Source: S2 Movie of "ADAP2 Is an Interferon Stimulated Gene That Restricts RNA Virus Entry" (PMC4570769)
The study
The authors study ADAP2, a GTPase-activating protein for Arf6 that binds phosphoinositides. In cultured human cells they test whether it affects infection by several RNA viruses, and examine where the protein is found and how it relates to actin and membrane traffic.

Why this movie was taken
It is part of the basic description of ADAP2 in living cells. U2OS cells were transfected with DsRed-ADAP2 (red, the overexpressed fusion protein) and YFP-actin (shown green, reports actin); imaging began about 48 h after transfection. No virus is mentioned for this movie. Four panels show the same field, left to right: merge, differential interference contrast (DIC), YFP-actin, DsRed-ADAP2. Cells without fluorescence are visible only in DIC. Images are stated to be 10 min apart; the printed clock appears to run from 02:48:02 to 04:40:04 (read as h:min:s), which does not clearly fit that interval and the number of distinct frames, so timing is uncertain. Scale is not given.

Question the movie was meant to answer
Where are ADAP2 and actin in the cell over time, and how do their distributions compare?

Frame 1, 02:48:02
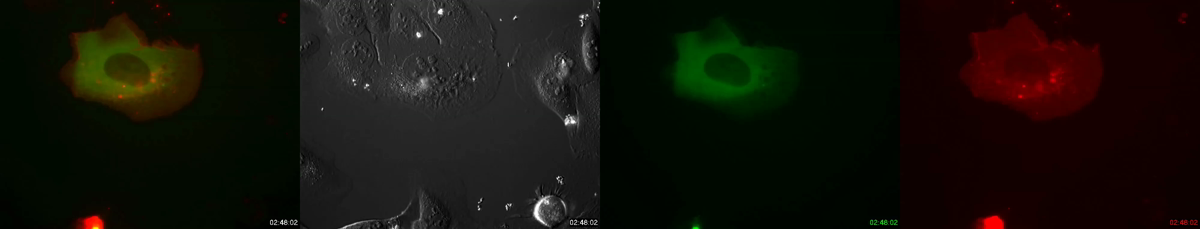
This U2OS cell is making two tagged proteins, so the movie can compare a membrane-trafficking regulator with the cytoskeleton it may influence. Arf6, a small GTPase, works at the plasma membrane and on endosomes. In other cells its GTP-bound form promotes phosphoinositide production, cortical actin remodelling, ruffling and membrane recycling. ADAP2 stimulates GTP hydrolysis by Arf6, and its phosphoinositide binding should bring it to membranes. The movie asks which membranes it occupies, and whether actin accompanies it there. No virus is mentioned, so this is a baseline, though with overexpressed protein.

The cell is spread and attached, and its thin edges overlap untransfected neighbours. DsRed-ADAP2 occupies the cytoplasm and largely spares the nucleus. It also concentrates in two thin lines that follow the neighbours' edges in DIC, where thicker cytoplasm steps down to a thin sheet. These are probably membrane bent or stacked at cell contacts rather than free ruffles, though a looped fold on the margin between them could be one. Bright ADAP2 puncta cluster beside the nucleus in a granular, vesicle-rich region, so they may be endosomal, although DsRed aggregates could look similar. YFP-actin is mostly diffuse, strongest around the nucleus and without resolved stress fibres, suggesting that a soluble pool dominates. It shows no obvious matching puncta. One frame cannot show whether these structures move.

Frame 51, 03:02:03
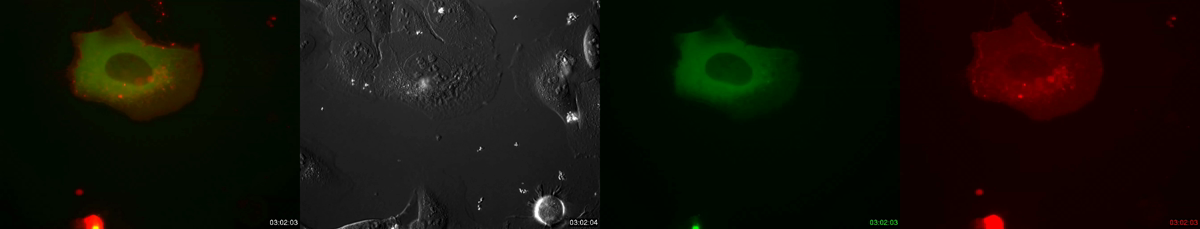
The cell's internal membranes are rearranging while the cell itself stays in place. Beside the stationary nucleus, the brightest ADAP2 cluster breaks up into a more numerous, scattered set along the same arc, and the vesicle-rich cytoplasm seen in DIC is also reorganised. This fits ADAP2 on mobile endosomes, probably carried by microtubule motors. Two sharp puncta just below the nucleus, however, keep almost the same place and brightness, so some ADAP2 sits in a long-lived body, perhaps an anchored or old endosome, or an aggregate. The clock advances about seven minutes between distinct images, too coarse to follow individual moving puncta or tell movement from fusion or fission.

ADAP2 lines still follow the neighbours' edges, and one now extends along the concave margin. New spots dot the opposite side, where a pointed corner has pulled in slightly, so the edge is probably being remodelled locally. YFP-actin remains diffuse and gains no matching puncta; small dim patches beside the nucleus suggest vesicles that exclude it. A thin actin coat could still be hidden by the soluble pool.

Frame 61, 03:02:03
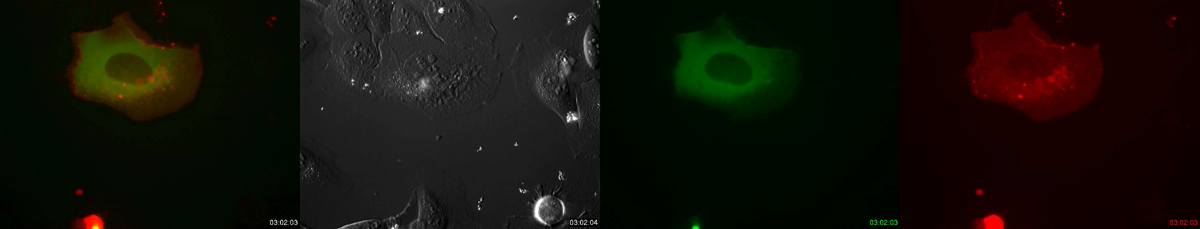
The cell shows no new behaviour here: the clock still reads 03:02:03 and every ADAP2 structure is in the same place, so this is the same exposure repeated. It says nothing about whether the puncta or the margin are stable.

The repeated view does show that ADAP2 along the concave edge continues inward as a thin line, with a sheet of cytoplasm beyond it. In DIC the inward part follows the edge of an untransfected neighbour that overlaps this sheet. It has followed that edge since the start, whereas in other cells free ruffles usually come and go within minutes. It therefore probably marks membrane pressed or folded at a cell contact, although overlapping membrane layers would also look brighter. The ADAP2 bodies beside the nucleus range from sharp points to broader, softer patches. They could be endosomes of different sizes, or clusters of small vesicles that are not resolved. YFP-actin has no matching line or puncta, so visible actin enrichment does not accompany ADAP2 at either site.

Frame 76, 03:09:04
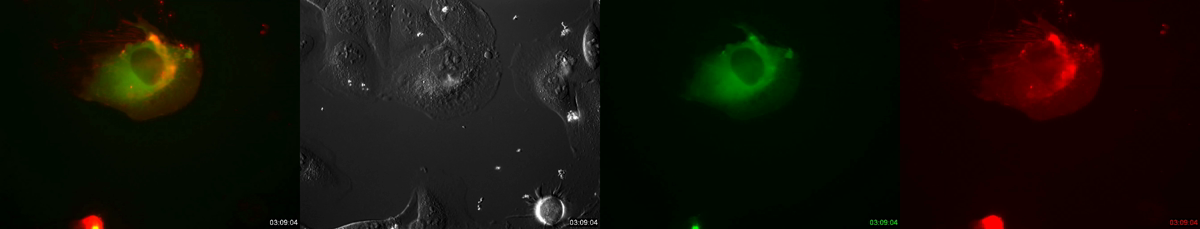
The cell abruptly pulls in the side that overlapped its neighbours, losing almost a fifth of its actin-filled area within one seven-minute interval. The sheets collapse toward the nucleus, leaving fine ADAP2-positive strands fanning over the vacated area. These look like retraction fibres, membrane tethers still held at old adhesions, and ADAP2's presence there fits membrane binding. The nucleus shifts away from the retreating side by about two fifths of its length and becomes rounder, while the lamella on the far side stays spread. Actomyosin contraction with local adhesion release is the probable cause, as in tail retraction or a stress response.

ADAP2 now packs into a bright band around the far side of the nucleus, probably vesicles swept together. YFP-actin rises along the same band, with a compact bright spot inside it, but less steeply than ADAP2. Cytoplasm heaped beside the nucleus could raise both, so ADAP2's extra rise probably reflects concentrated membranes. Actin also peaks with ADAP2 in a clump at the contracted edge. These are the first clear shared enrichments deep in the cell. The strands show little actin, but a faint core could be missed.

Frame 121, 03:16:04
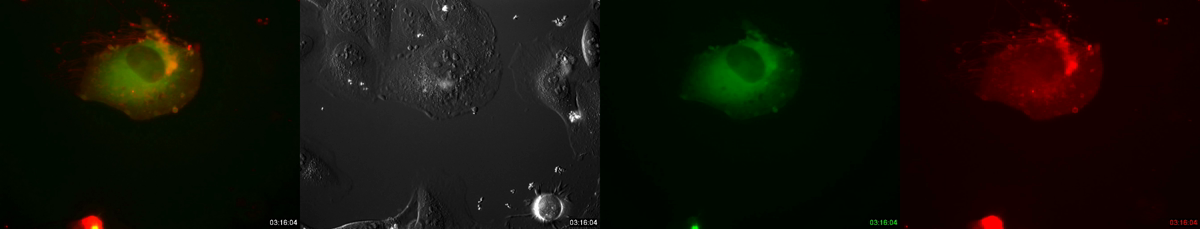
The retraction stops, the contracted cell regains a little area, and its membranes are reorganised. ADAP2 withdraws from the lower part of its band beside the nucleus, leaving a shorter, compact cluster, while puncta and small rings appear across the cytoplasm and near the still-spread margin. This supports the band being a movable vesicle cluster, although one interval cannot show that the new structures came from it. YFP-actin still peaks at the same point as the ADAP2 cluster, so the two remain together there, perhaps in thick cytoplasm.

The clearest ring lies on the far margin. ADAP2 follows its rim, YFP-actin fills its centre about twice as brightly as the cytoplasm around it, and DIC shows a rounded body at the edge. This is probably a surface bleb, pushed out by pressure after the contraction; a fluid-filled macropinosome should exclude actin. YFP-actin gains other faint peripheral spots, some near ADAP2 structures, which may be smaller blebs or actin-coated vesicles. Most actin remains diffuse. The retraction strands persist, and beads stand out along them.

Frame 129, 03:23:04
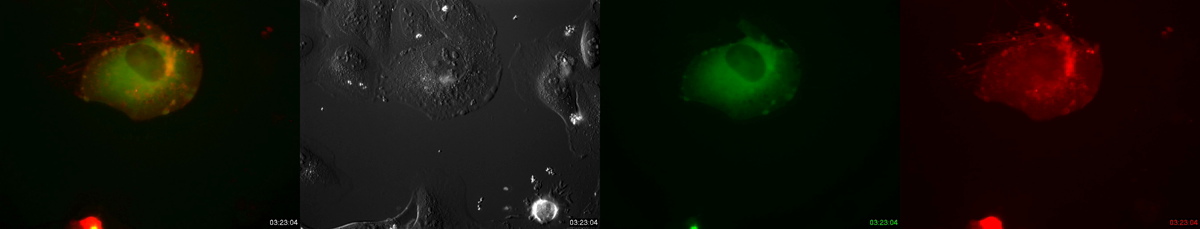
The cell has settled into its contracted shape and is redistributing membrane inside it. ADAP2's compact cluster beside the nucleus becomes a narrower, straighter band, and YFP-actin still peaks at the same point. Their overlap has now lasted three images, which fits either vesicles with associated actin or vesicles lying in a thick ridge of cytoplasm. More soft puncta and small ring-like bodies appear below and beyond the nucleus. This fits vesicles dispersing from the cluster, although a seven-minute gap cannot trace their origin.

The far lamella keeps its outline while its edge changes: the sharp marginal ring is replaced by a dimmer, actin-filled body a short way along the margin, and DIC shows other small bodies at the edges. In other cells a bleb grows and retracts within a few minutes (PMC4632591), so this is probably a new bleb rather than the same one.

At the contracted edge, the clump rich in both proteins loosens into a thin flap with faint, smooth YFP-actin and bright ADAP2 spots along its border. The earlier shared enrichment there was therefore probably partly piled-up cytoplasm. Long, straight ADAP2 strands still cross the vacated area.

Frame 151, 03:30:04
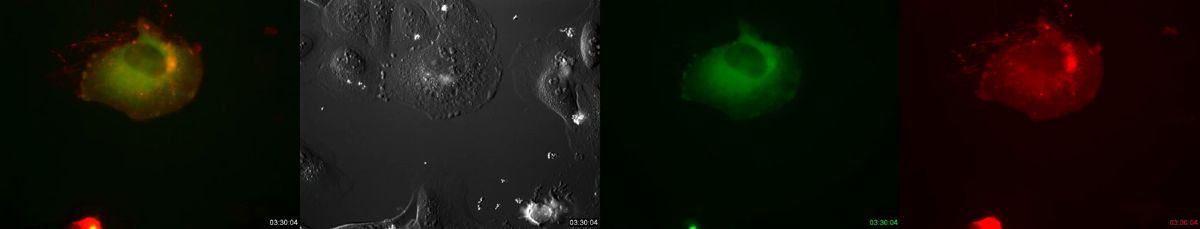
The cell is now blebbing along the margin facing its untransfected neighbour. DIC shows the few small bumps there growing into a row of smooth, rounded bodies, with smaller ones along the lower edge. In other cells, contraction raises internal pressure and pushes out membrane that has come loose from its actin cortex, so blebs would fit a contracted cell. Faint YFP-actin and ADAP2 lie together in these bodies, as expected for cytoplasm enclosed by membrane. Large vesicles at the edge remain possible.

The ADAP2 band beside the nucleus shortens into a compact cluster, and YFP-actin forms a bright spot at exactly the same place. Thick cytoplasm could contribute, but a spot this compact leaves room for actin associated with the clustered membranes. Granular cytoplasm nearby rearranges, consistent with continued vesicle movement. YFP-actin is clearer in the flap at the contracted edge. The retraction strands and far lamella largely persist. Elsewhere, a rounded unlabelled cell that has been held by retraction fibres since the start elongates and becomes lobed; it is probably dividing, though blebbing or re-spreading could look similar.

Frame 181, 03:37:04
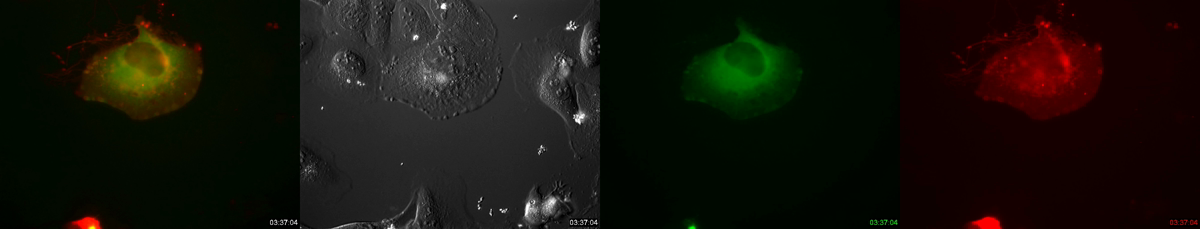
The cell is dispersing its vesicle cluster and shifting its blebs to other stretches of margin. ADAP2's compact body beside the nucleus shrinks and dims into a narrow streak running along the nuclear edge toward the flap, while a softer ADAP2 patch grows below the nucleus, over the granular area in DIC. Vesicles probably redistributed along microtubules, although the gap is too long to show transfer, and a focus shift could soften the signal.

YFP-actin narrows with ADAP2 into a ridge along the same side of the nucleus and into the flap, still peaking where the streak does. Cytoplasm squeezed beside the tilted, newly indented nucleus could explain much of this, since actin does not mark the new ADAP2 patch.

Along the margin facing the neighbour, the rounded bodies shrink or disappear, while small bumps line the lower and far edges. This turnover favours blebs over stored vesicles. The unlabelled rounded cell has become two bodies of similar size, so division is now likely.

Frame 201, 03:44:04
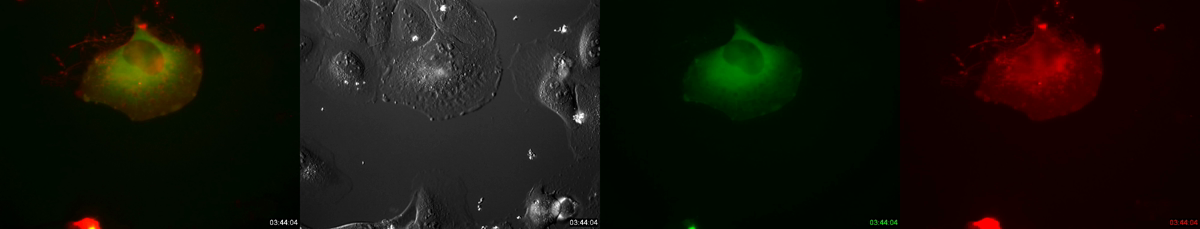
The cell holds its contracted shape while its ADAP2-bearing membranes spread out again. ADAP2's narrow streak along the nuclear edge breaks down into a broad, soft patch centred inward of that edge, and the upper part leading to the flap fades. Fine, short ADAP2 lines and grains now fill the cytoplasm on the opposite side. They may be endosomal tubules, which Arf6 recycling pathways form in other cells, or rows of unresolved vesicles. A small focus change could soften the patch.

The smooth YFP-actin ridge stays at the nuclear edge with little loss although ADAP2's peak has left it, so most of that overlap was probably thick cytoplasm. The compact actin spot that sat in the ADAP2 cluster has faded, however, so some actin may have gone with those membranes. Actin marks neither the new patch nor the lines. At the flap's tip, separate ADAP2 spots give way to one compact body with no comparable actin peak, perhaps membrane gathered at a remaining anchor.

Most retraction strands persist. One of the unlabelled cell's two halves now flattens onto the dish while the other stays round, as separating daughter cells do, so this cell has almost certainly divided.

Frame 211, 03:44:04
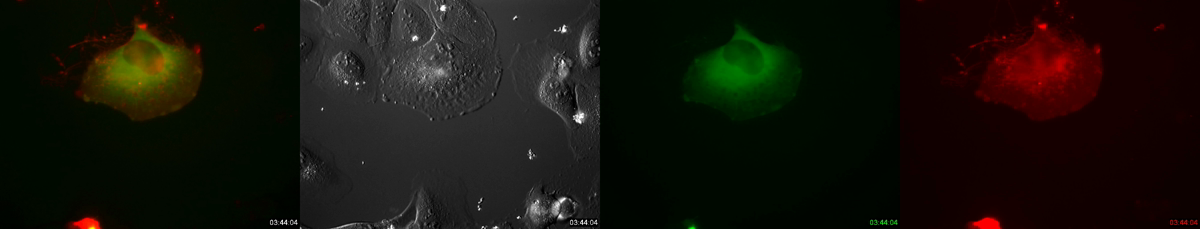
The cell shows no new behaviour: the clock still reads 03:44:04 and every structure is where it was, so this is the same exposure repeated and not evidence that the dispersed ADAP2 membranes are stable.

The repeated view does refine where actin sits. Faint YFP-actin spots mark several pointed corners of the margin, and the edge bows inward between two of them, as a contractile edge does when held at adhesions. Some of the peripheral spots I assigned to blebs may therefore be actin at anchored corners, although folded membrane could look similar. ADAP2 is also present at some corners, but the two proteins need not be interacting there.

YFP-actin is brightest where the nucleus is indented, probably in thick cytoplasm, and is interrupted below it by a small dark hole, likely a vesicle that excludes actin.

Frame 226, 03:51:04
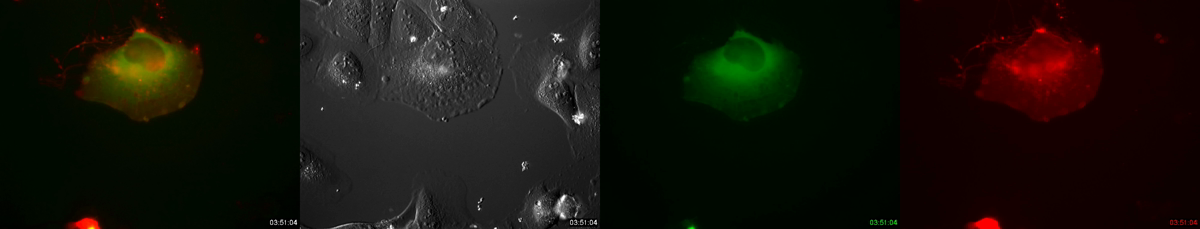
The cell is gathering its ADAP2-bearing membranes back beside the nucleus, so the dispersal I described was temporary. The soft patch is replaced by a brighter crescent of several blurred lobes hugging the nuclear side that faces the lamella, while the fine lines and grains farther out become sparser. Vesicles probably moved inward along microtubules toward the nucleus, as dynein carries endosomes in other cells, though a focus change could blur or hide some structures.

The contracted flap shortens and broadens: its ADAP2-rich tip draws toward the nucleus and its inward-curving sides straighten. The nucleus keeps its notch on the side facing the lamella, and YFP-actin forms a bright band there that overlaps the crescent without matching its lobes. Thick cytoplasm may explain that overlap. On the neighbour-facing margin, one larger rounded body appears in DIC; YFP-actin fills it about twice as brightly as the cytoplasm around it and ADAP2 is also raised, so it is probably a bleb. Most retraction strands remain outside the cell, so the tip's movement did not require their wholesale release.

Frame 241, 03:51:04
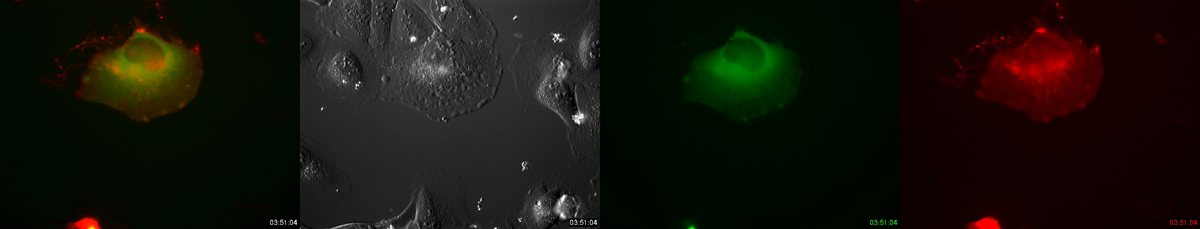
The cell shows no new behaviour: the clock still reads 03:51:04 and all structures stay in place, so this is the same exposure repeated and cannot show whether the regathered ADAP2 crescent is stable.

The repeated view separates the two proteins better. One ADAP2 lobe of the crescent overlaps the edge of the nucleus where YFP-actin is dim, so thick cytoplasm cannot explain that lobe. It is probably a vesicle cluster lying above or below the nucleus, blurred by being out of focus. The notch in the nucleus, by contrast, is filled by bright, smooth actin-rich cytoplasm. YFP-actin keeps faint spots at corners of the margin, and small dim holes pepper the lamella, probably vesicles that exclude it.

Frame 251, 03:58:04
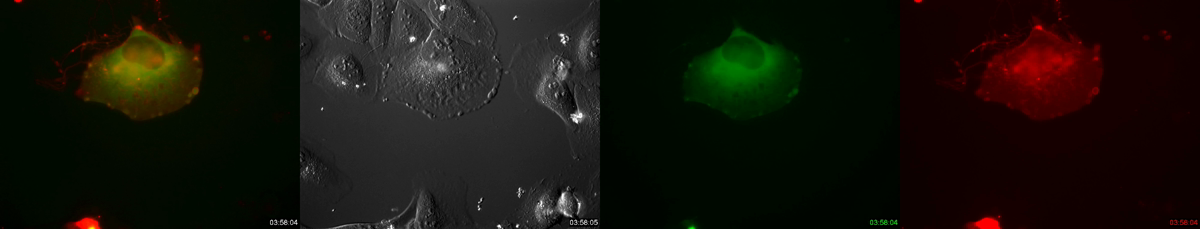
The cell carries more blebs again, now around much of its spread margin. DIC shows small rounded bodies multiplying along both sides and the lower edge. In other cells, blebs form where pressure lifts membrane off the actin cortex, and each lasts only a few minutes (PMC4632591), so these are probably new ones. ADAP2 rings the clearest body, at the edge of the far lamella, while YFP-actin fills it, which again fits bleb membrane around actin-containing cytoplasm rather than a macropinosome.

The flap is again drawn to a point, with smooth, inward-curving sides lined by ADAP2 and faint actin, as if under tension between anchors. Since the retraction the nucleus has drifted toward this flap by about a third of its length, so the cell is probably still being pulled that way.

Beside the nucleus, the ADAP2 crescent softens into broad patches reaching over it, while fine lines reappear in the cytoplasm below. Vesicles may be dispersing, but focus nearer the cell base would look similar, so the gathering and dispersal I described may be partly focal.

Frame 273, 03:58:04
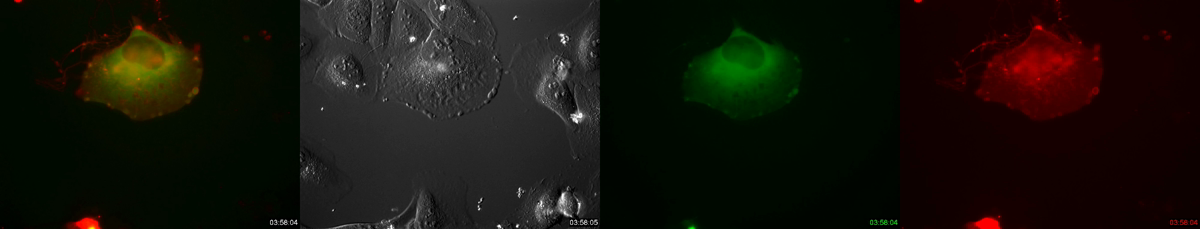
The cell shows no new behaviour: the clock still reads 03:58:04 and every structure stays in place, so this is the same exposure repeated and not evidence that the blebs or the tense flap are stable.

The repeated view resolves the softened ADAP2 signal. ADAP2 forms two soft lobes overlapping the nucleus, where YFP-actin is dim, and a separate patch beside it, where actin is bright. The lobes are probably vesicle clusters above or below the nucleus; thick cytoplasm could contribute to the outer patch. A few sharp ADAP2 puncta lie nearby. One of them, just below the nuclear notch, has been present in every image, keeping close to the nucleus as it moved and never showing a clear actin peak; it is probably a long-lived endosome or an aggregate.

In the lamella, some holes in YFP-actin retain ADAP2 signal, which fits ADAP2 on the membrane of vesicles that exclude actin. At the clearest marginal ring, by contrast, actin fills the interior and ADAP2 follows the rim, favouring a cytoplasm-filled bleb over a fluid-filled macropinosome.

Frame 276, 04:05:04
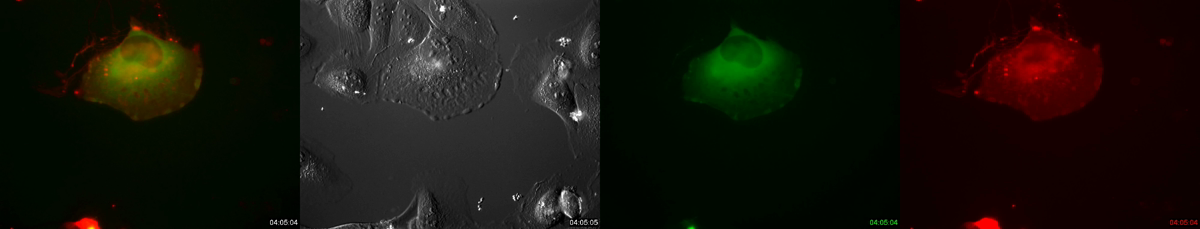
The cell redistributes its blebs while its contracted body holds its shape. DIC shows the rounded bodies along the neighbour-facing and lower margins becoming flatter, and the bright actin-filled bleb at the far lamella is replaced by a longer actin-rich body farther along that edge. In other cells, actin reassembles under a bleb and myosin pulls it in within a minute or two (PMC4632591), so seven-minute images cannot follow any one bleb through this.

The untransfected neighbour shifts toward open space, its nucleus flattening while debris elsewhere on the dish stays put, and another untransfected cell beyond it begins to round up. The ADAP2 strands draw into longer, more continuous lines on that side, so the neighbour may be pulling or rearranging these tethers, though focus could also join separate spots.

ADAP2's soft patches beside and over the nucleus change form again, and a pair of sharp puncta stands out nearby. YFP-actin stays in a broad band below the nucleus without matching them, so these vesicle-like structures lack visible actin enrichment.

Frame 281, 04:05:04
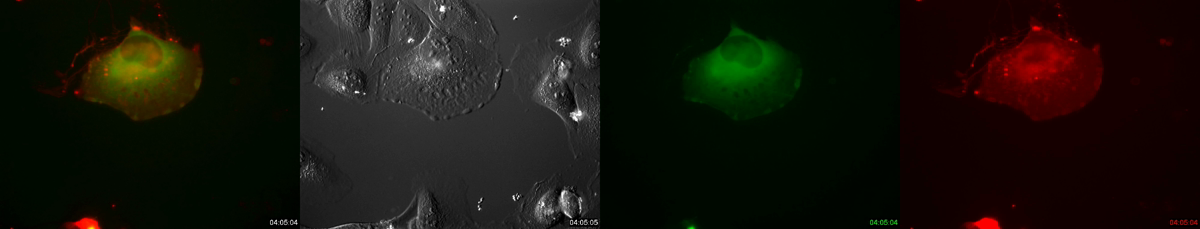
The cell shows no new behaviour: the clock still reads 04:05:04 and every structure stays in place, so this is the same exposure repeated and not evidence that the flattened blebs or the puncta are stable.

The repeated view shows several small, flattened bodies still lining the far and lower margins of the lamella, with YFP-actin stronger there than in the thin cytoplasm just inside, and a smaller rise in ADAP2. They could be shallow blebs filled with actin-containing cytoplasm, or local cortical actin assembly, which in other cells accompanies bleb retraction. One time point cannot separate these. A faint straight YFP-actin line, without matching ADAP2, crosses the far lamella just inside the margin and is probably a thin actin bundle.

ADAP2's soft lobes cover most of the nucleus but leave the part nearest the flap dim. This patchiness argues against ADAP2 spread evenly through the nucleoplasm and fits membrane clusters above or below the nucleus. The sharp puncta beside it still have no matching actin peak.

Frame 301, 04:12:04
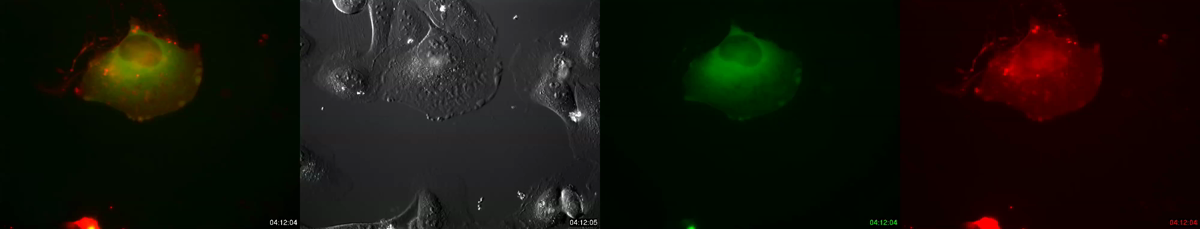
The cell is moving its blebbing to new stretches of margin while regathering ADAP2 membranes beside the nucleus. On the neighbour-facing side, DIC shows the row of small bodies giving way to a smoother, scalloped edge, while crisp beads now cluster at two corners of the lower margin, with the edge between them nearly bare. Blebs probably form where the cortex is held at adhesions and strained, although short ruffles could look similar. Faint YFP-actin and ADAP2 spots both lie at these corners, so the overlap there may reflect folded or cytoplasm-filled membrane.

ADAP2 now forms a brighter, clumped group on the neighbour-facing side of the nucleus, at the place where the pair of sharp puncta lay, while softer signal still covers part of the nucleus. Vesicles have probably joined the puncta there, although focus may contribute. YFP-actin stays smooth, with no peak matching this group. The flap and retraction strands largely persist, so membrane traffic continues without another large contraction here, even as an untransfected cell nearby finishes rounding up on its own retraction fibres, probably to divide.

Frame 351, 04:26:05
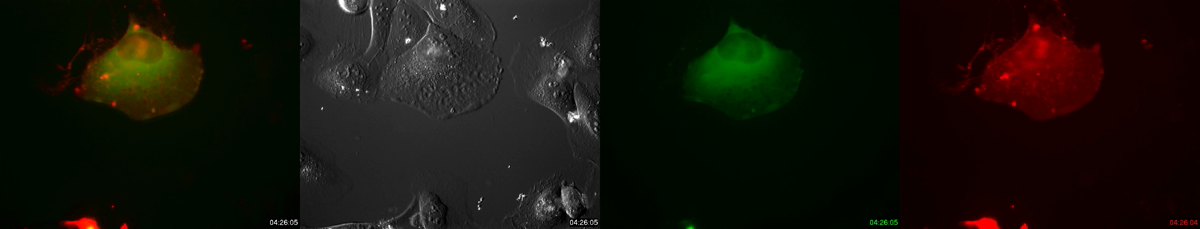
The cell's lower margin becomes much smoother over two clock intervals. Rounded bodies are first swollen along the lower margin and far lamella, with YFP-actin inside and ADAP2 on several rims; by 04:26 most of those on the lower margin are gone, while small bumps remain along the far edge. This supports short-lived, cytoplasm-filled blebs over stable folds, although growth and retraction themselves fall between samples.

One structure behaves differently. A sharp, bright ADAP2 ring appears near the neighbour-facing lower margin and persists as a compact body while the nearby blebs vanish, and YFP-actin does not rise there at all. It could be a large endosome or macropinosome carrying ADAP2, but an ADAP2-bearing membrane fragment stuck to the cell would also fit, since a similar speck briefly appears outside.

ADAP2's cluster beside the nucleus first extends toward it as a streak, then shrinks to a compact body, while a separate bright patch forms over the nucleus. Vesicles probably redistributed, though focus may contribute. YFP-actin matches neither, so this internal ADAP2 pool lacks visible actin enrichment.

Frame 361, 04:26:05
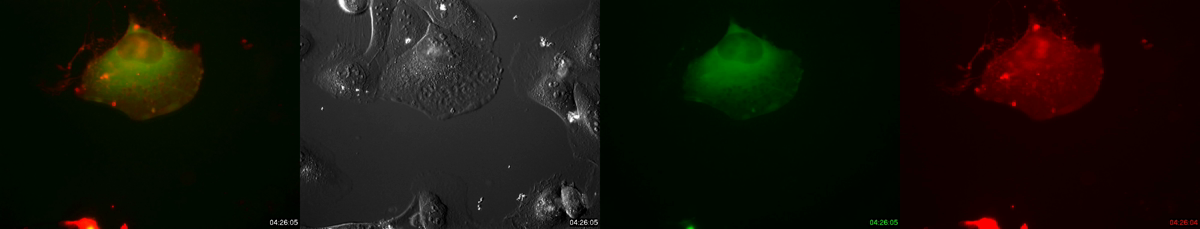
The cell shows no new behaviour: the clock still reads 04:26:05 and every structure stays in place, so this is the same exposure repeated and not evidence that the compact ADAP2 body or the smoother margin is stable.

The repeated view shows some actin structure more clearly now that the blebs are fewer. Short YFP-actin streaks lie along the lower margin, and a thin straight line crosses the far lamella, with little matching ADAP2. They are probably cortical or adhesion-linked actin bundles, though the marginal streaks could be shallow folds. Just inside the lower margin, one small body carries both proteins, unlike the ADAP2-rich body at the edge nearer the neighbour. It may be a remaining bleb or an actin-coated vesicle, so shared enrichment is possible at individual sites.

ADAP2's patch over the nucleus is a soft bar where DIC also shows a dense granular area, supporting vesicles stacked above or below the nucleus rather than protein within it. In the lamella, several holes in YFP-actin retain ADAP2, again fitting vesicle membranes.

